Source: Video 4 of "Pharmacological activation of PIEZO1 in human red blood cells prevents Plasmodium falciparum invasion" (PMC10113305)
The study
The authors treat human red blood cells in vitro with chemical activators of PIEZO1, a mechanosensitive cation channel permeable to sodium, potassium and calcium. They examine the cells' calcium, shape, hydration and ion content, and test whether the treatment affects infection by Plasmodium falciparum.

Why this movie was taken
It follows red blood cell shape over a longer period than the companion movies, which cover the first seconds to minutes after drug addition. Red blood cells from human donors, in complete medium (RPMI/albumax), were treated with 10 µM of the PIEZO1 activator Yoda1 and placed directly in a glass-bottom dish. No parasites are mentioned for this movie. Single-panel inverted brightfield view, no fluorescent marker, 63× objective, 37 °C and 5% CO2. Recorded at 6 images per min over about 2.5 h; the file has 85 frames, so it is probably subsampled. The printed clock is in minutes, from 0 to 140. Scale bar 10 µm.

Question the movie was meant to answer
What shapes do the red blood cells have over more than two hours with Yoda1, and do these shapes change or stay the same?

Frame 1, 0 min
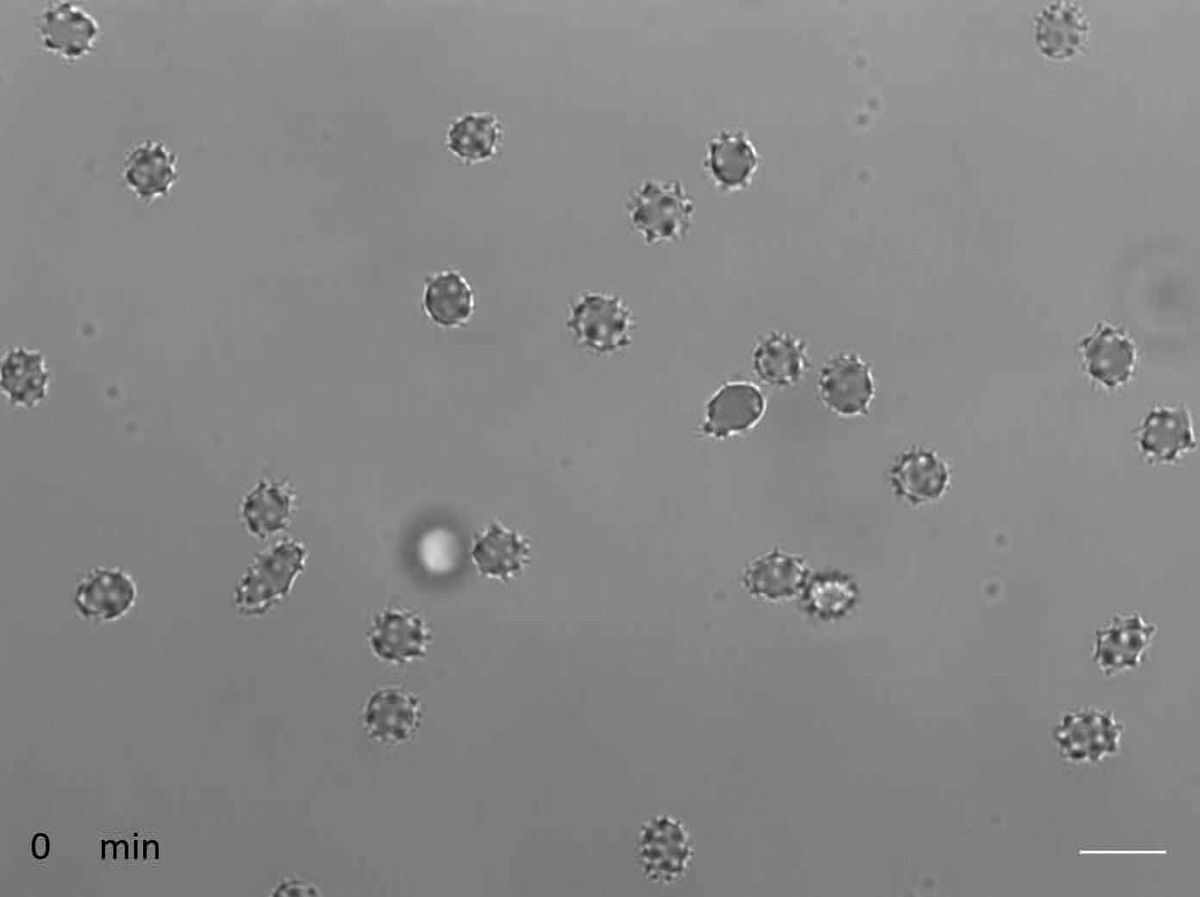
These human red blood cells are already echinocytes at clock zero: nearly every one has lost the biconcave disc and carries short, fairly regular spicules over a rounded body about 6–7 µm across. A red cell has no nucleus or organelles. Its shape comes from a lipid bilayer tied to a spectrin-actin network, and from its ion and water content, with pumps keeping calcium very low and potassium high. PIEZO1 normally opens briefly when the membrane is stretched, but Yoda1 favours its open state without that force. From other work, the calcium that enters opens the Gardos potassium channel; potassium, chloride and water leave, and the cell shrinks (PMC4456639). Calcium can also activate lipid scrambling and alter membrane-skeleton attachments, and excess outer-leaflet area favours outward spikes.

The spicules therefore probably reflect a PIEZO1 response that began before this recording. In the study's companion movies, most vehicle-treated cells keep smooth outlines for 20 min, whereas 5 µM Yoda1 crenates most cells within about a minute. The chambers differ, so contact with this glass could still add to it. The response is uneven: one oval cell is largely smooth with small projections at one end, and another has only a low, bumpy outline. The movie now tests whether this shape persists, progresses toward spheres or lysis, or reverts to discs as channels and pumps rebalance.

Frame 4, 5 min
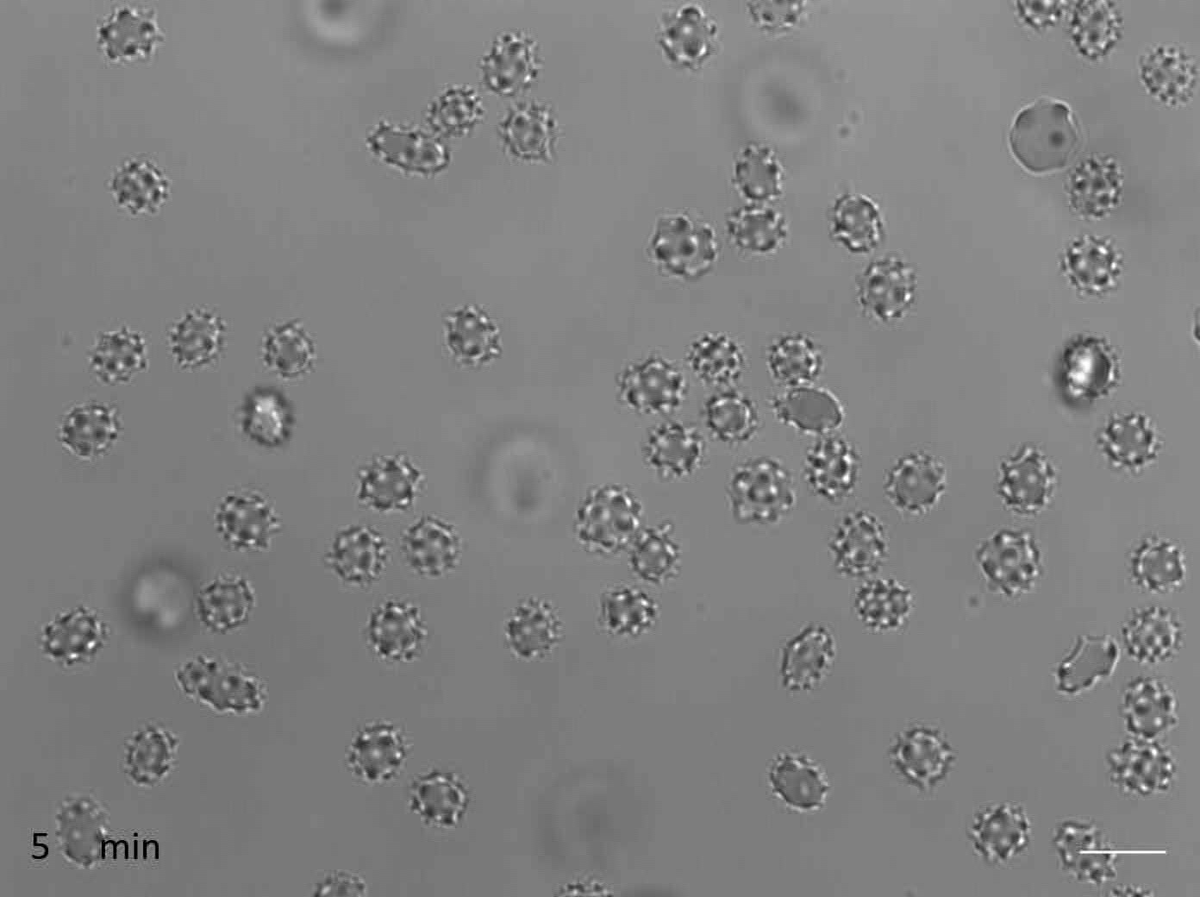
The cells stay echinocytic, and the state becomes more uniform: two cells that began with only a low, bumpy outline now carry distinct spicules, a change mostly made within the first two minutes. In those late responders, calcium-driven water loss and membrane rearrangement were probably still under way, although rolling could expose hidden spicules. No tracked cell visibly reverts to a disc or lyses.

The population on the glass more than doubles because red cells, denser than medium, are settling, not dividing. Newcomers mostly land already spiculated, and some still above the focal plane have crenated edges. That weakens glass contact as the main cause, though not other effects of the medium.

Responses remain uneven. The smooth oval cell keeps its projections at one end, and an elongated cell has a smooth body with knobs at its ends. A newly landed cell is broad (over 8 µm), with only two or three low bumps on an otherwise smooth face, so it either crenated weakly or is already losing spicules. These cells may differ in PIEZO1 or Gardos activity, cell age or membrane-skeleton properties.

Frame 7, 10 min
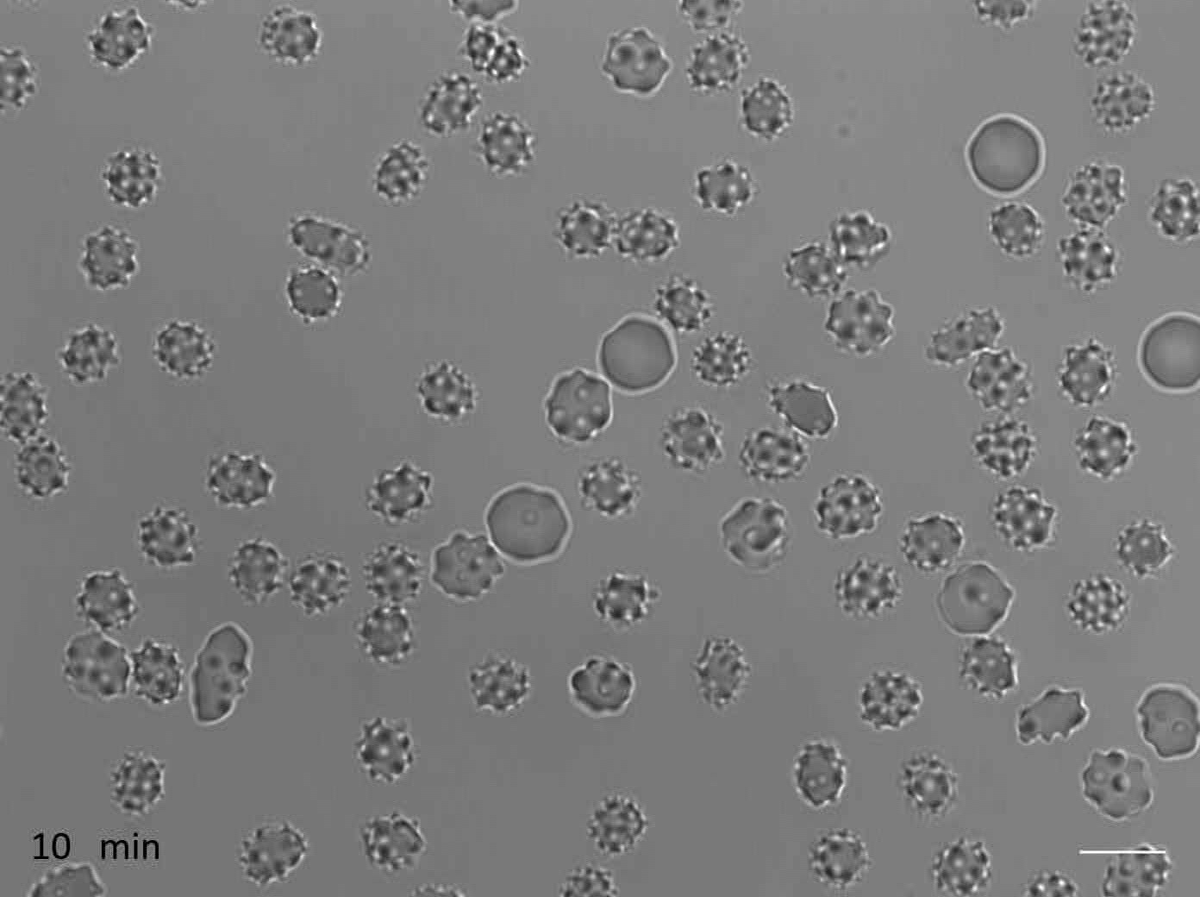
A minority of the red cells are now losing their spicules, so the echinocyte state is reversible in at least some of them. Two of the broader echinocytes, followed since about 3 min, each drop from many spicules to a couple of facial bumps between one frame and the next, at 7–8 and 8–10 min. One now has a smooth outline with a single faint facial bump, the other still has two. A third broad cell is already smooth, and the broad newcomer lost its last bumps by 7 min. These cells are now about 8–9 µm wide. An elongated spiculated cell has likewise smoothed to a few bumps. Most smaller echinocytes remain sharply spiculated, and no lysis is visible.

Membrane drawn back from spicules into the main surface could account for much of the widening. Probably the bilayer-skeleton balance is relaxing as PIEZO1 current wanes and the calcium pump lowers calcium. Sodium entry through PIEZO1 could also draw in water and swell the cells, but brightfield cannot measure volume. Flattening against glass is another possibility, though neighbours on the same glass stay spiculated, so cells must differ in their response.

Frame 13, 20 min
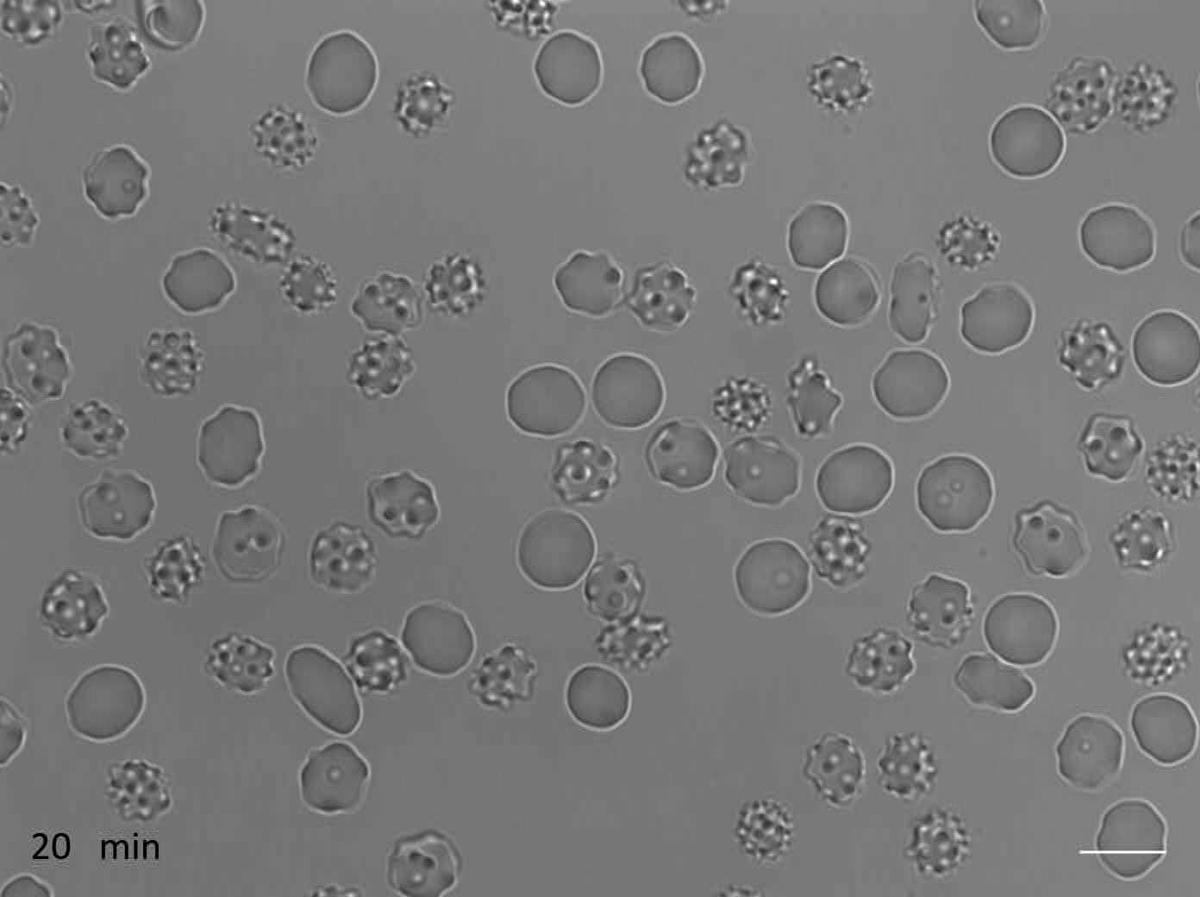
Recovery from the echinocyte state is spreading: more than a third of the red cells are now smooth or nearly so, up from a handful at 10 min. Each cell appears to recover on its own schedule. Several broad echinocytes pass from many spicules to a few wide bumps, then to one or two on a smooth face, and finally to none, mostly within 3–6 minutes. One elongated cell loses its bumps but stays oval. The smallest echinocytes remain tightly spiculated, and the angular cell keeps its end projections.

The recovered round cells are about 8 µm wide. A red cell's roughly fixed membrane area would make a sphere of only 6–7 µm, so these must be flattened, which argues against the marked swelling I raised earlier. A central dimple is not evident, though the focus shift near 18 min alters contrast.

The gradual smoothing fits falling calcium and bilayer-skeleton rebalancing. Rehydration by pumps is probably too slow to drive it: normal sodium and potassium pump-leak turnover is only about 2–3 mmol per litre of cells per hour (PMC5732905), although sodium entry through PIEZO1 could return some water. Differences in PIEZO1, Gardos or calcium pump activity could set the timing. No lysis is evident.

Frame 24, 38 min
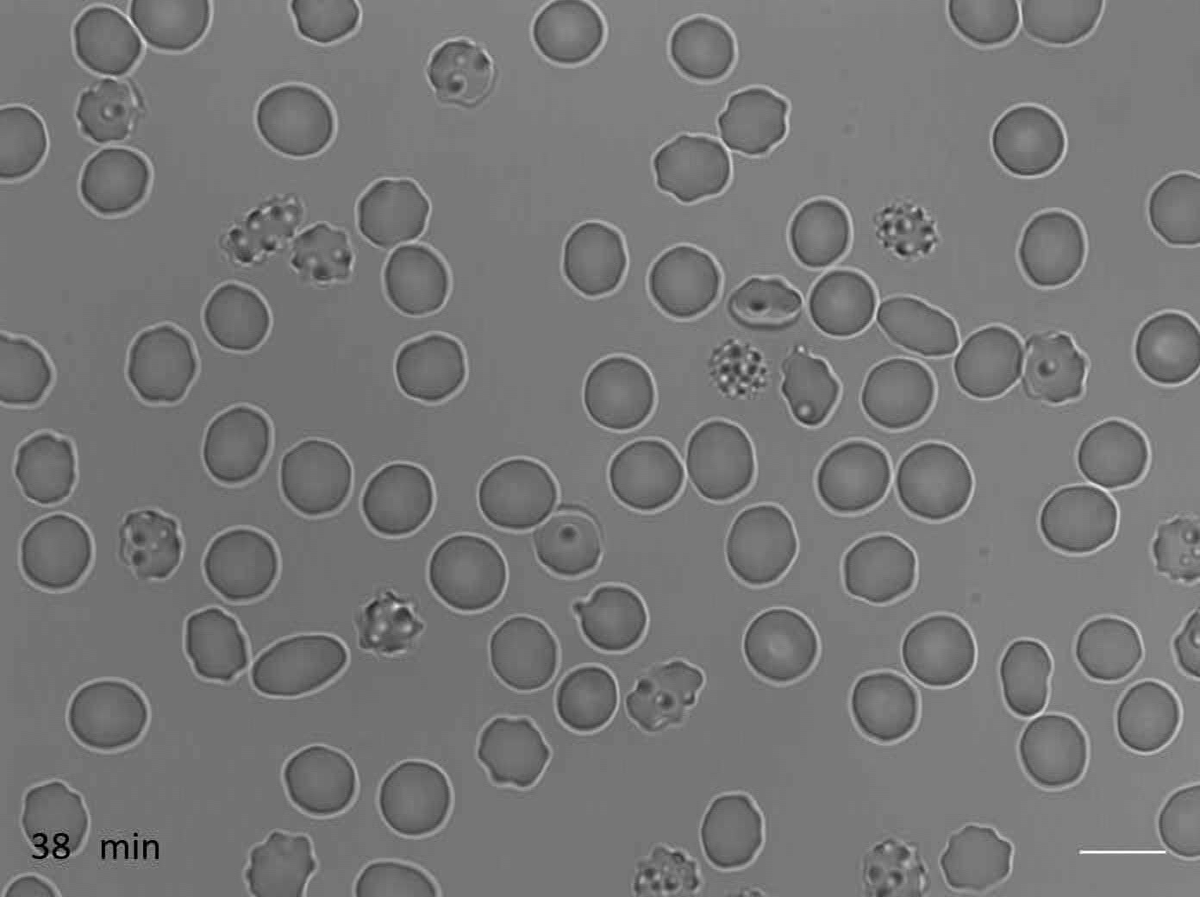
Recovery has become the majority state: roughly four in five red cells are now smooth or only faintly scalloped, and most of the switch came by about 30 min, with stragglers following more slowly. Broad echinocytes recovered first and many narrower ones have now followed, so small size delayed recovery rather than ruling it out. Two tightly spiculated cells remain almost unchanged, perhaps with stronger calcium entry or Gardos-driven dehydration, or weaker calcium pumping.

The last spicule can be stubborn. One otherwise smooth cell, an ordinary echinocyte earlier, has kept a single edge knob since about 27 min, and its neighbour a single spot on its face since about 25 min, longer than the 3–6 minutes I gave for smoothing. The angular cell likewise keeps its end projections and one round spot at the opposite end. Local skeleton or lipid rearrangement may hold these.

No drug washout is described, so PIEZO1 activity probably declined, Yoda1 was bound by Albumax, or pumping caught up. A few cells show faint central shading, possibly shallow dimples, though focus could produce this. No lysis is evident.

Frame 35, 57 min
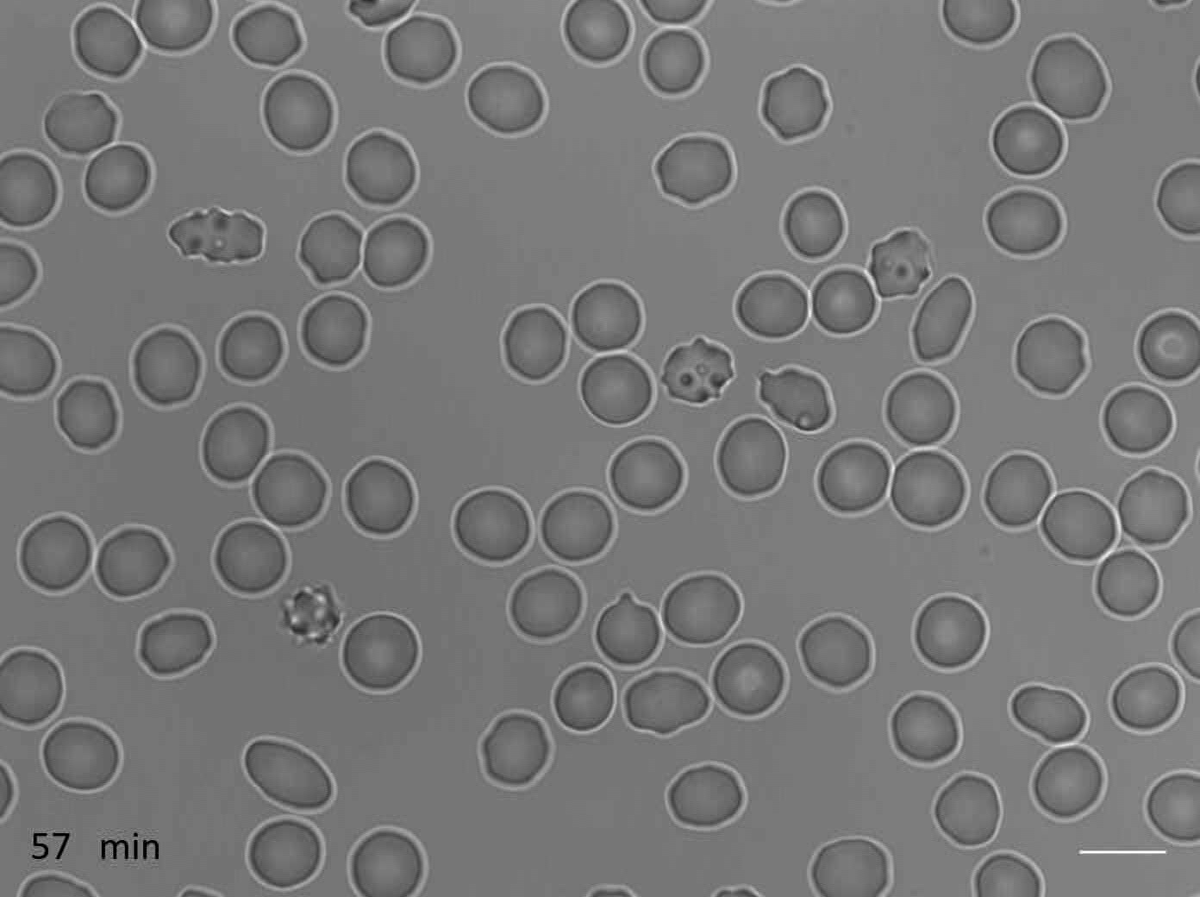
The last strongly crenated red cells are now recovering too, so more than nine in ten are smooth or only faintly scalloped. The two tightly spiculated cells that looked unchanged at 38 min were delayed, not locked: one began exchanging its many fine spicules for fewer, coarser bumps by about 47 min, the other mainly after 50 min. The elongated echinocyte is following the same path. This makes irreversible dehydration or membrane loss unlikely in these cells; slower calcium clearance or ion and water recovery probably set their delay.

One small echinocyte still keeps prominent spicules. The angular cell retains its end projections, and the single edge knob has lasted nearly 30 min, although the neighbour's facial spot disappeared by 42 min. Such fixed features suggest local skeleton or membrane defects, perhaps predating Yoda1.

Recovered cells do not visibly re-crenate. Several have brighter centres, possibly shallow dimples, but brightfield focus leaves this uncertain. No lysis is evident.

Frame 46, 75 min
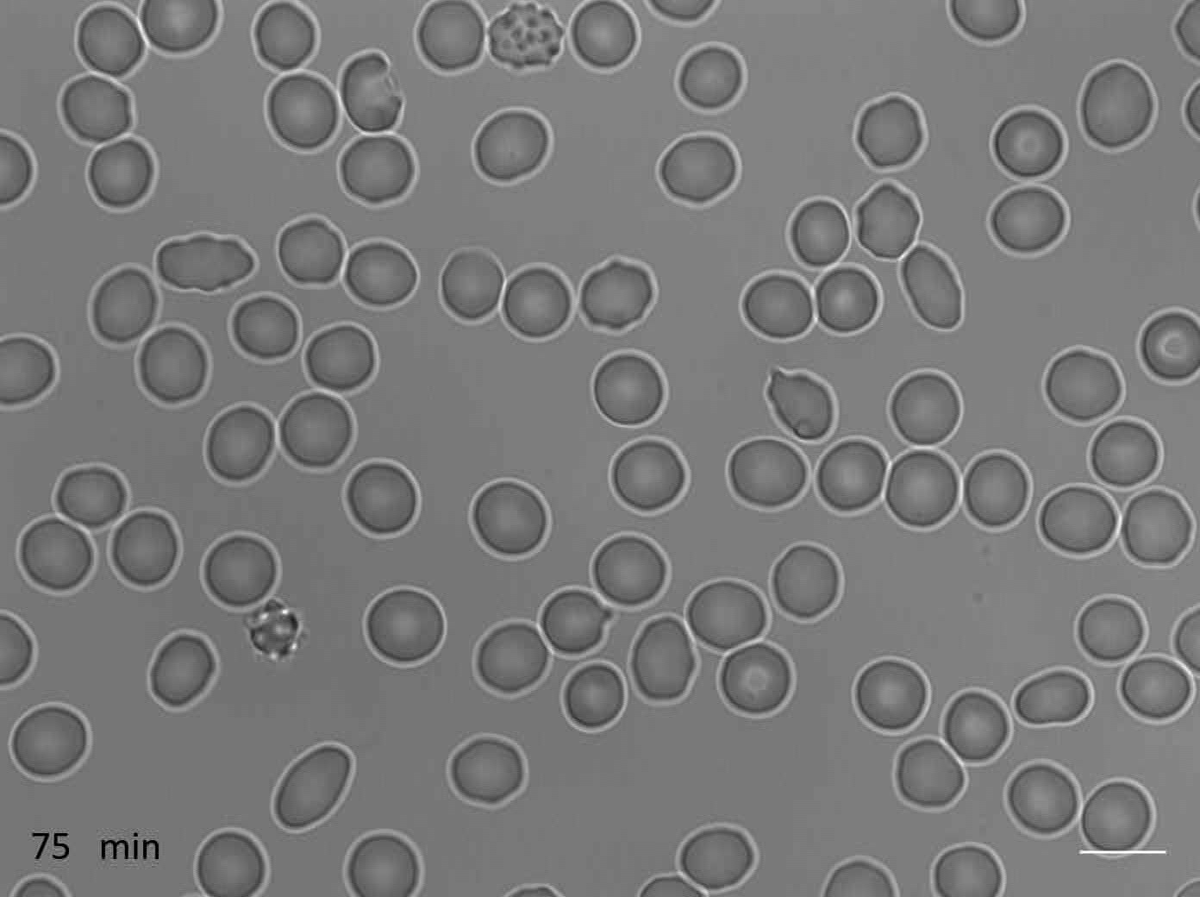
The late red cells continue along the recovery path, but slowly. One of the two formerly tightly spiculated cells loses its facial bumps down to a single spot by about 63–67 min and lacks even that by 75 min, keeping a scalloped rim. The other is reduced to a few blunt corners, and the elongated echinocyte to a wavy outline. Relaxation over some 20 minutes or more, against 3–6 minutes in early cells, suggests slower calcium clearance or ion and water recovery, or a stiffer membrane skeleton.

The small echinocyte goes the other way. It had broadened, with fewer, coarser bumps, at about 25–40 min, but its projected area has since fallen by about a sixth, and it is now a compact body with separate knobs. Its recovery apparently began and then failed, possibly through further dehydration or membrane loss, although tilt could change its profile. The angular cell and the edge-knob cell keep their fixed features.

A densely spiculated cell and a notched one drift in from outside the field, so neither shape arose here; unrecovered cells evidently persist elsewhere. Smooth cells remain smooth, with no visible re-crenation or lysis, so the recovered state looks stable.

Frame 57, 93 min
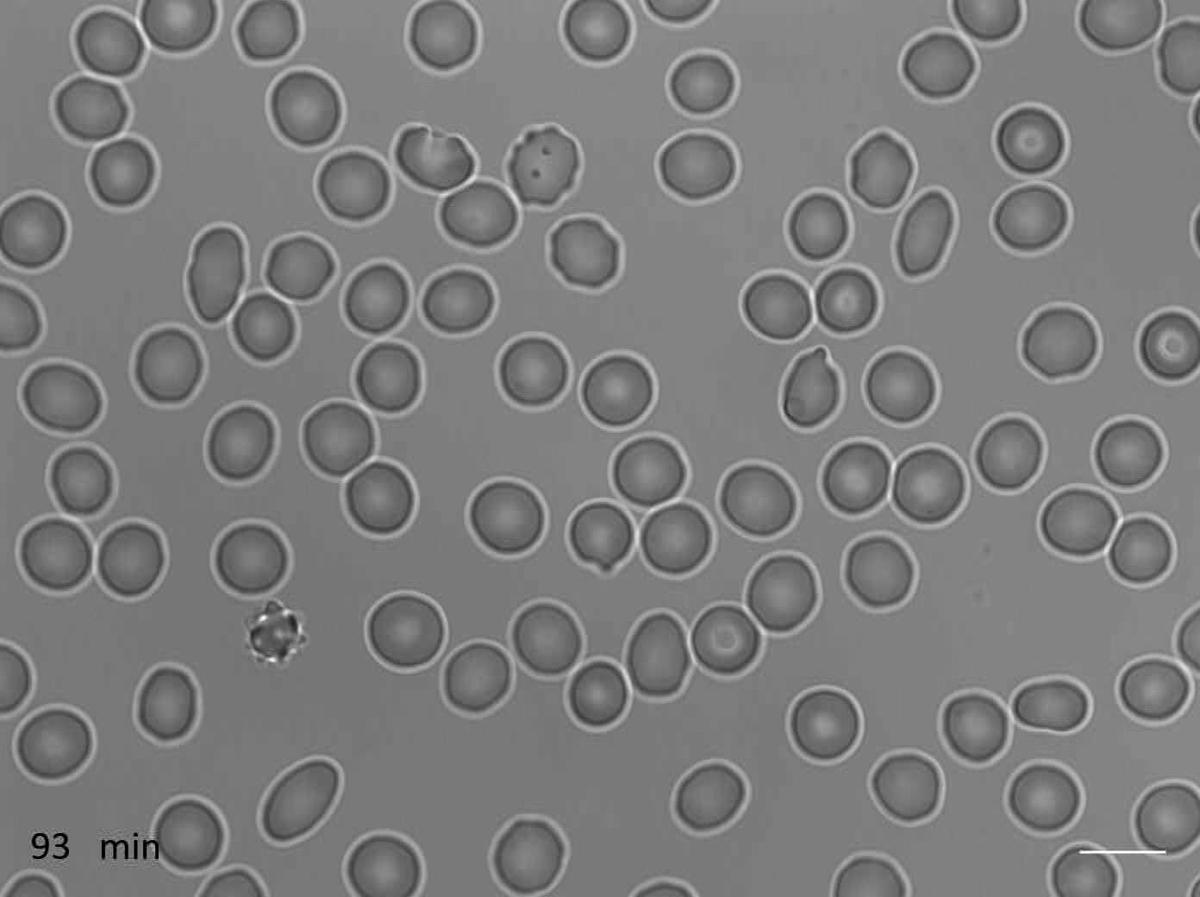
Even a densely spiculated red cell is now recovering, so late recovery still runs along the same path. The cell that drifted in at 75 min loses its facial spicules steadily, from more than a dozen to about six by 82–83 min and only two or three small spots by 90–93 min, while its rim stays scalloped. The face thus clears before the edge, as in the earlier late responder, probably as calcium and water balance recover and the bilayer and skeleton relax together. Rim curvature might help the last bumps persist there.

The elongated echinocyte has become a nearly smooth oval, so losing spicules does not make it round. The other stragglers keep only blunt corners.

The small echinocyte remains compact and spiculated. The edge knob turns with its rotating cell, now over an hour old, supporting a local membrane or skeletal defect. The notched and angular cells also keep their features. Smooth cells do not re-crenate, and no lysis is evident.

